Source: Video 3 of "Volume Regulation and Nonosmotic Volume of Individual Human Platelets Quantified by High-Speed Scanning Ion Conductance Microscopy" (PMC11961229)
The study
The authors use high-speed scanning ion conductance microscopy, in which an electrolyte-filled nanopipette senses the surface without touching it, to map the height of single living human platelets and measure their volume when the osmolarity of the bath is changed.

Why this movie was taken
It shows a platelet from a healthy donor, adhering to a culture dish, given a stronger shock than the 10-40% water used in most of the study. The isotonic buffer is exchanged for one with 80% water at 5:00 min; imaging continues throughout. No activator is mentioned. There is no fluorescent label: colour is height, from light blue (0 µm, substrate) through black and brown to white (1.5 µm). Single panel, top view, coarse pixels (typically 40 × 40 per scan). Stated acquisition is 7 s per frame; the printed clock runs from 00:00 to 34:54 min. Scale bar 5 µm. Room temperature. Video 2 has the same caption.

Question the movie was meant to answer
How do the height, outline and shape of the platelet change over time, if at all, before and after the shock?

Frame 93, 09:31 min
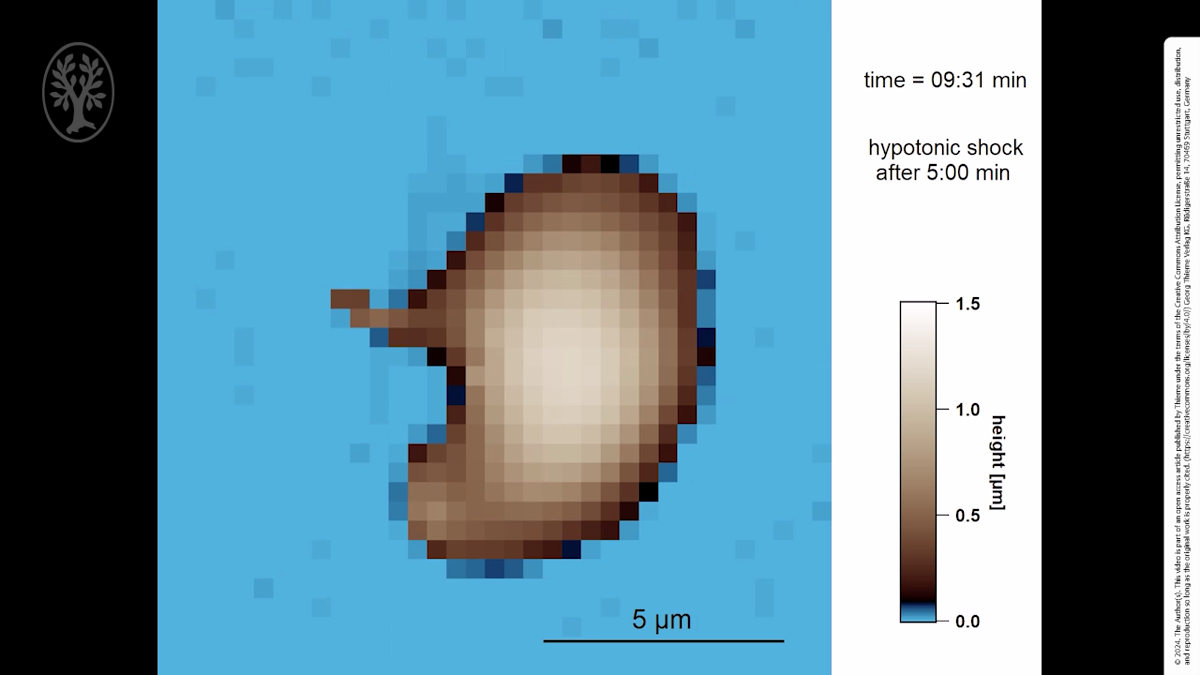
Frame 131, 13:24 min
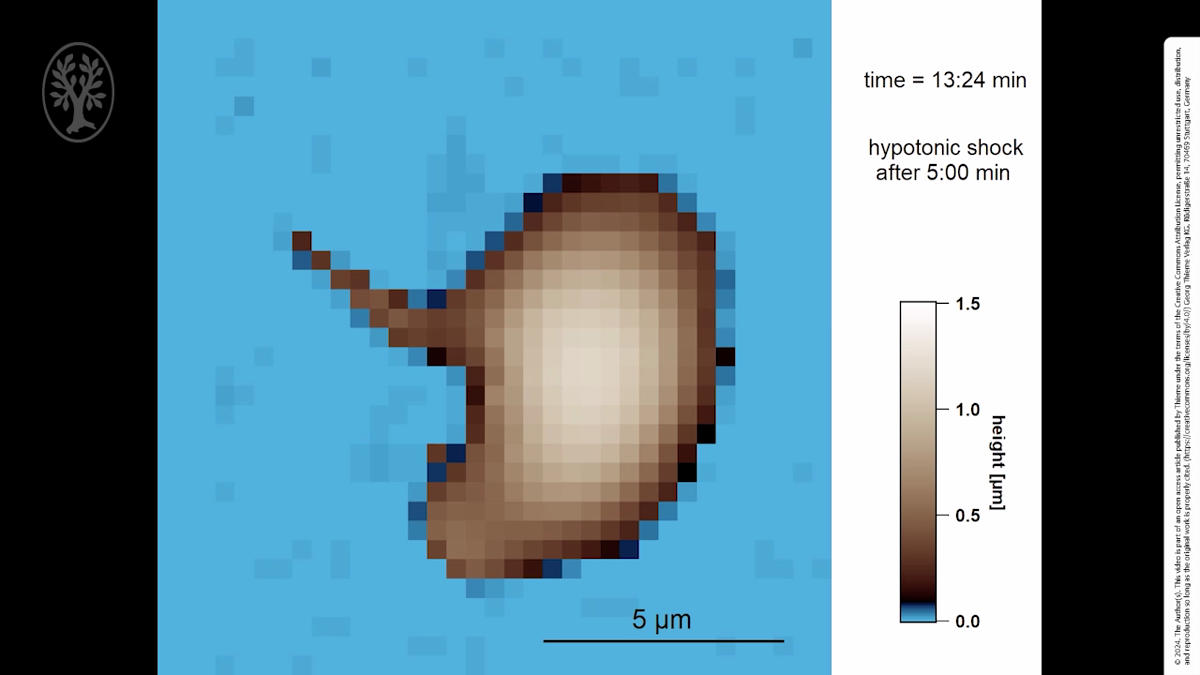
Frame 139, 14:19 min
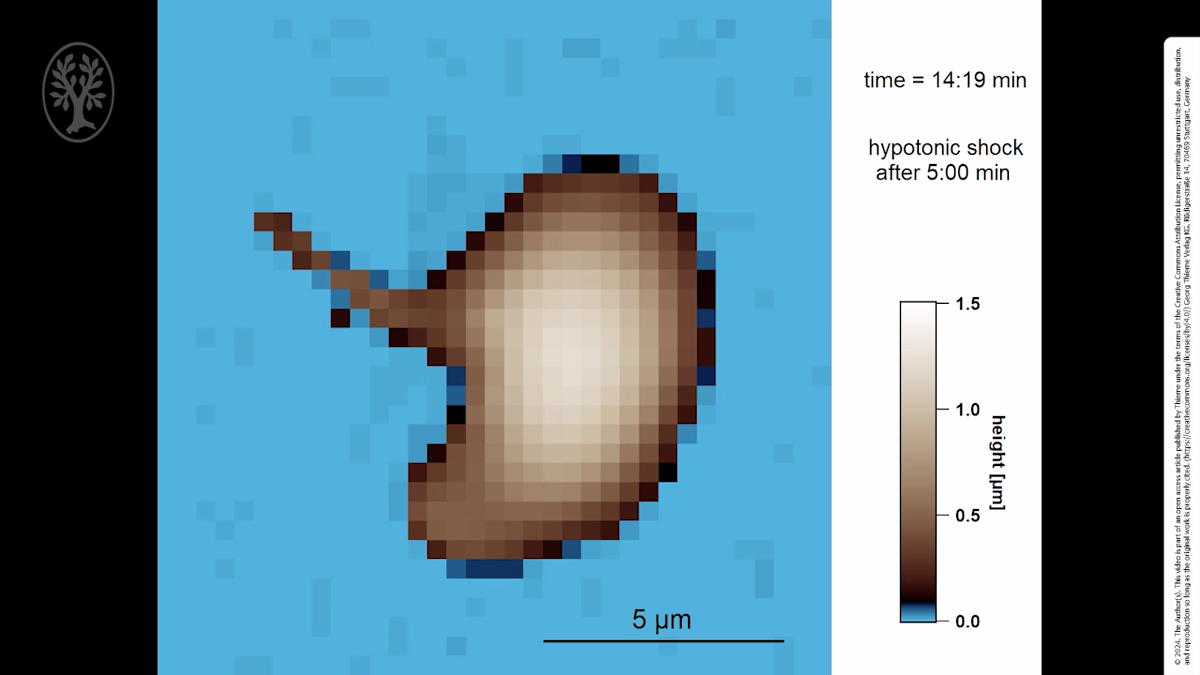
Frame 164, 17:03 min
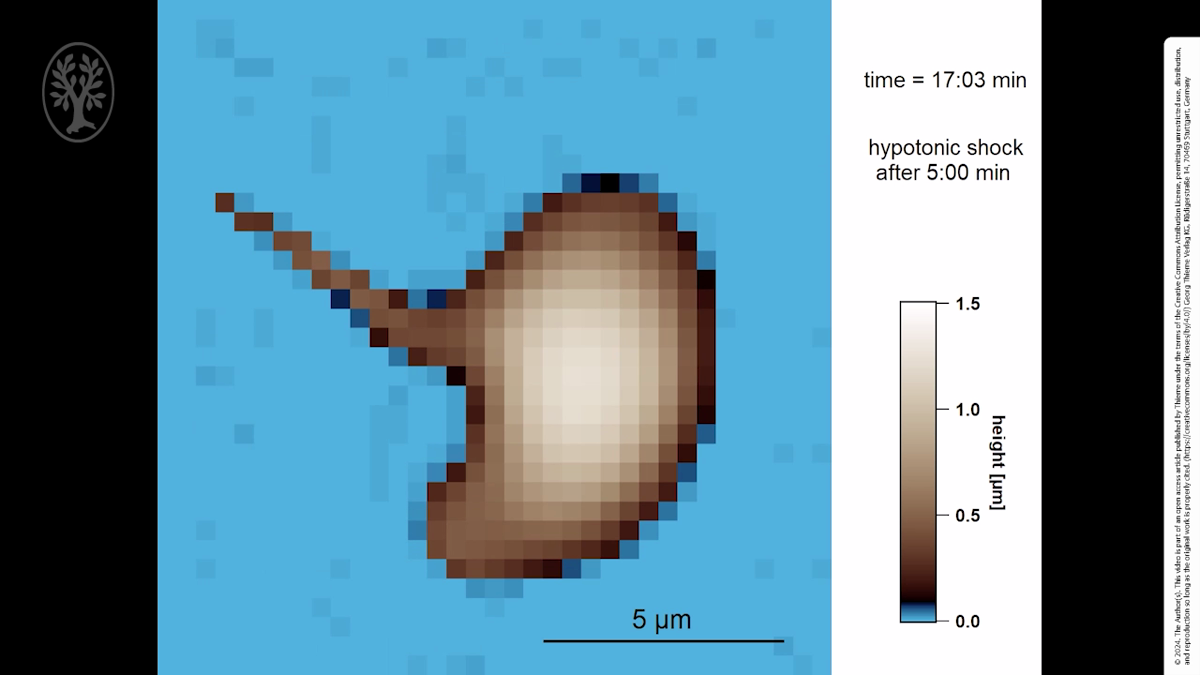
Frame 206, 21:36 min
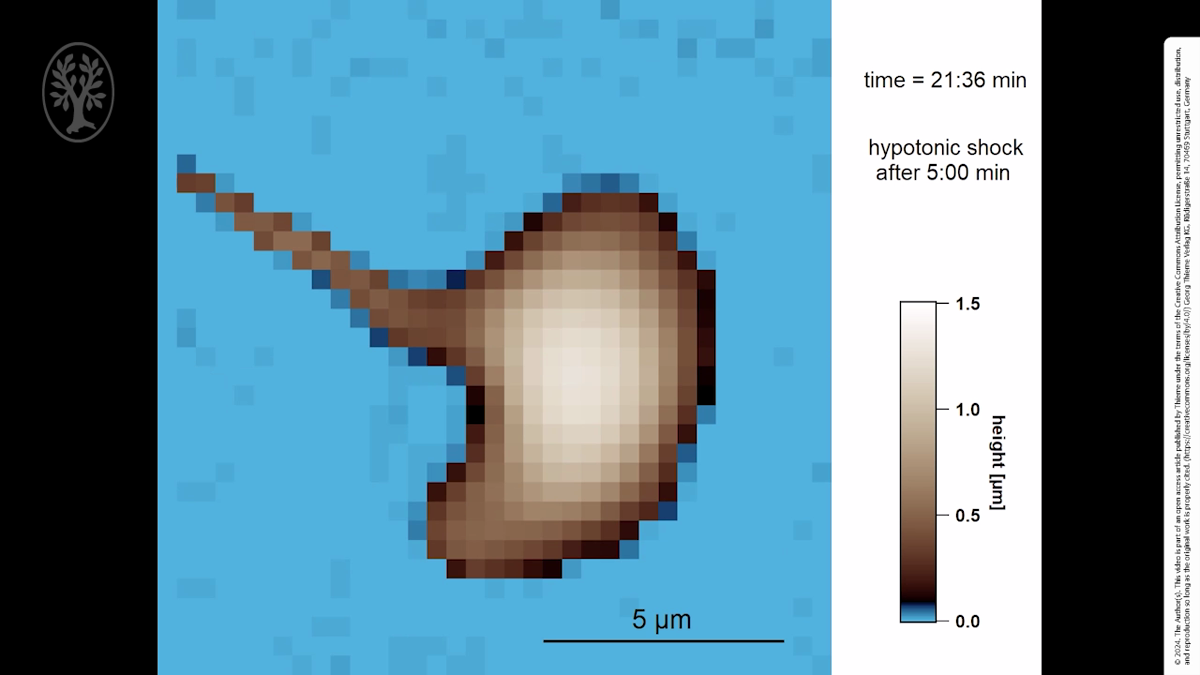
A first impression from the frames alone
Volume recovery starts at once, then stops at about 2.2 times rest. Frames: the height-map volume peaks near 33 µm³ (06:06-06:57), falls to about 25 µm³ by 09:31, then stays flat until about 20 min while the dome holds at 1.2-1.3 µm. Known: regulatory volume decrease normally carries a cell back toward rest; my earlier notes record that a platelet given 40% water did so by about 10 min. Inference: the recovery machinery switches off, runs out of permeant osmolytes, or is balanced by ion entry through a stable leak. A lasting plateau argues for a new pump-leak set point over progressive lysis. Clipping at the top of the height scale may hide a higher peak, which would make the early loss larger.

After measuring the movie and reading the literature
Shocked platelet shrinks briefly, then stays swollen
In both movies of single platelets put into very dilute buffer, the cell swelled to about three times its volume, gave back roughly a third of that swelling within about three minutes, and then stayed near 2.2 to 2.4 times rest for about ten minutes; the one cell filmed longer later shrank slowly again.

What cannot be tested comes first: no movie includes a channel blocker, a membrane dye, a return to isotonic buffer or a bath record at 80% water. The volume course is measured; its cause is not.

The platelet did what the first reader said. It rests at 11.0 fL, peaks at 32.3 fL (2.93 times rest) at 6.5 min and falls to 24.5 fL by 9.5 min. From 9.5 to 19.5 min total volume stays at 2.24 times rest, with no loss (slope +0.019 ± 0.008 fL/min), and an exponential with an asymptote fits far better than continuing decay. Clipping hides about 0.1 fL. Real scans are about 27 s apart, so a brief higher peak could be missed.

Early loss followed by a pause is seen in 2 of 2 cells at 80% water. The cells are not identical: Video 2 falls from 3.16 to about 2.30 and then rebounds slightly to about 2.4, yet by 10 min both have recovered 36% of the swelling. The 40% movie instead returns to rest.

Several results cut against a fixed set point. In both cells the body loses volume during the pause while the filopodia gain it, and a top-view method may overestimate raised or rounded parts. In the one cell filmed beyond 20 min, total volume falls again from about 22 min, to 1.95 times rest. This begins before the filopodium reaches the image edge at 24.3 min.

The premise that recovery normally reaches rest is wrong for this preparation: the paper's normal platelets at 40% water level off near 1.3 times rest. At 80%, regaining rest volume would need the loss of about 80% of osmolytes, so a high plateau need not mean failure. Under the paper's nonosmotic fraction the cell retains about 57%, near the 60% of the 40% movie at 10 min. That match is with one strong responder; the typical 40% platelet would retain 87%, so I do not generalise it.

The paper gives for 80% only a mean peak of 2.32 and the filopodium; Fig. S3G shows this cell as stills without a volume curve. The nearest known result is kidney duct cells that stabilise above rest after partial recovery; modelling gives RVD without channel changes. What remains new is the level and timing in two platelets, possibly selected for filopodia. Osmolyte-limited partial recovery is most likely (about 55%); switch-off, resealing pores and balancing ion entry remain open.

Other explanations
1. Recovery switches off or swelling activates the platelet. For: activators suppress RVD in the paper; filopodia grow during the pause. Against: activators abolish RVD from the start, whereas here it is fast and then ends; loss resumes in the main movie. About 17%.

2. Tension-driven membrane pores leak contents near peak and reseal. For: loss begins at the largest apparent surface (+6% main, about +9% Video 2); CHO cells below about 63 mOsm rupture and then plateau or partly shrink; the Video 2 rebound fits reswelling after resealing. Against: smooth one-minute decay, no dye. About 15%.

3. Ion entry balances ion exit (stable leak). For: no net loss for 10 min; the Video 2 rebound. Against: the main cell later declines. Not separable by volume; it could be the end state of the best explanation or of rival 2. No separate figure given.

4. Bath osmolarity still changing. Against: at 40% the current settles in about 20 s (Fig. S1F). For: no record at 80%, and a slow drift could produce the small rebound. About 5%.

5. Imaging or display artefact. A top view fills in overhangs, so rounding cells and raised filopodia may inflate volume and could mask a slow loss: the body alone declines in 2 of 2 cells. Against: flat baseline; insensitive to threshold and clipping. About 8%.

6. Progressive lysis: not supported at 9.5-19.5 min; open for the late decline.

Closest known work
NEAREST: PMC2809319 (opened). Rat collecting-duct cells in 50% water swell over 60%, recover without lag, stabilise ABOVE rest (110 against 93 µm³), and undershoot on return to isotonic (71). Same partial recovery to a raised plateau. Differs: cell type, milder shock, seconds. Left as new: the same in 2 single platelets at 80% water, with level and duration.

PMC11961229 (source, opened): same cells and method, partial recovery at 40%; no 80% time course.

PMC8635019 (opened): U937 pump-leak model, RVD to a balanced state with unchanged channels; 160 mOsm, not platelets.

PMC7750460 (opened): CHO cells down to 32 mOsm, including 63 mOsm, close to the 59 mOsm expected here; plateau and partial-shrinkage types, rupture model. Differs: cell type, 60 min, often no recovery in electrolyte.

PMC4355067 (opened): HEK293 at 100 mOsm in sucrose recover fully in about 20 min, so strong dilution alone does not dictate arrest; entry of permeant inositol abolishes recovery.

PMC11599563 (opened): assumes near-complete recovery after RVD; different focus.

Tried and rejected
- Clipping hiding a much larger peak: rejected, about 0.1 fL.
- Continuous slow recovery misread as a plateau: rejected for total volume at 9.5-19.5 min. Not rejected for the body alone, which declines in both cells.
- Late decline as loss of the filopodium from view: rejected for its start (loss precedes edge contact at 24.33 min); after that the size of the loss is uncertain.
- Threshold artefact: rejected for 0.06-0.12 µm; 0.2-0.3 µm cuts off the thin resting lamella.
- My first Video 2 slope (+0.012) came from a mask that dropped a filopodium; with all objects kept it is +0.043 ± 0.014.
- 'RVD normally returns to rest' as the yardstick: rejected for this preparation.
- A general equal-osmolyte-loss rule: withdrawn; the typical 40% platelet does not fit.
- The last literature search was refused; older platelet RVD papers outside the open collection were not read.

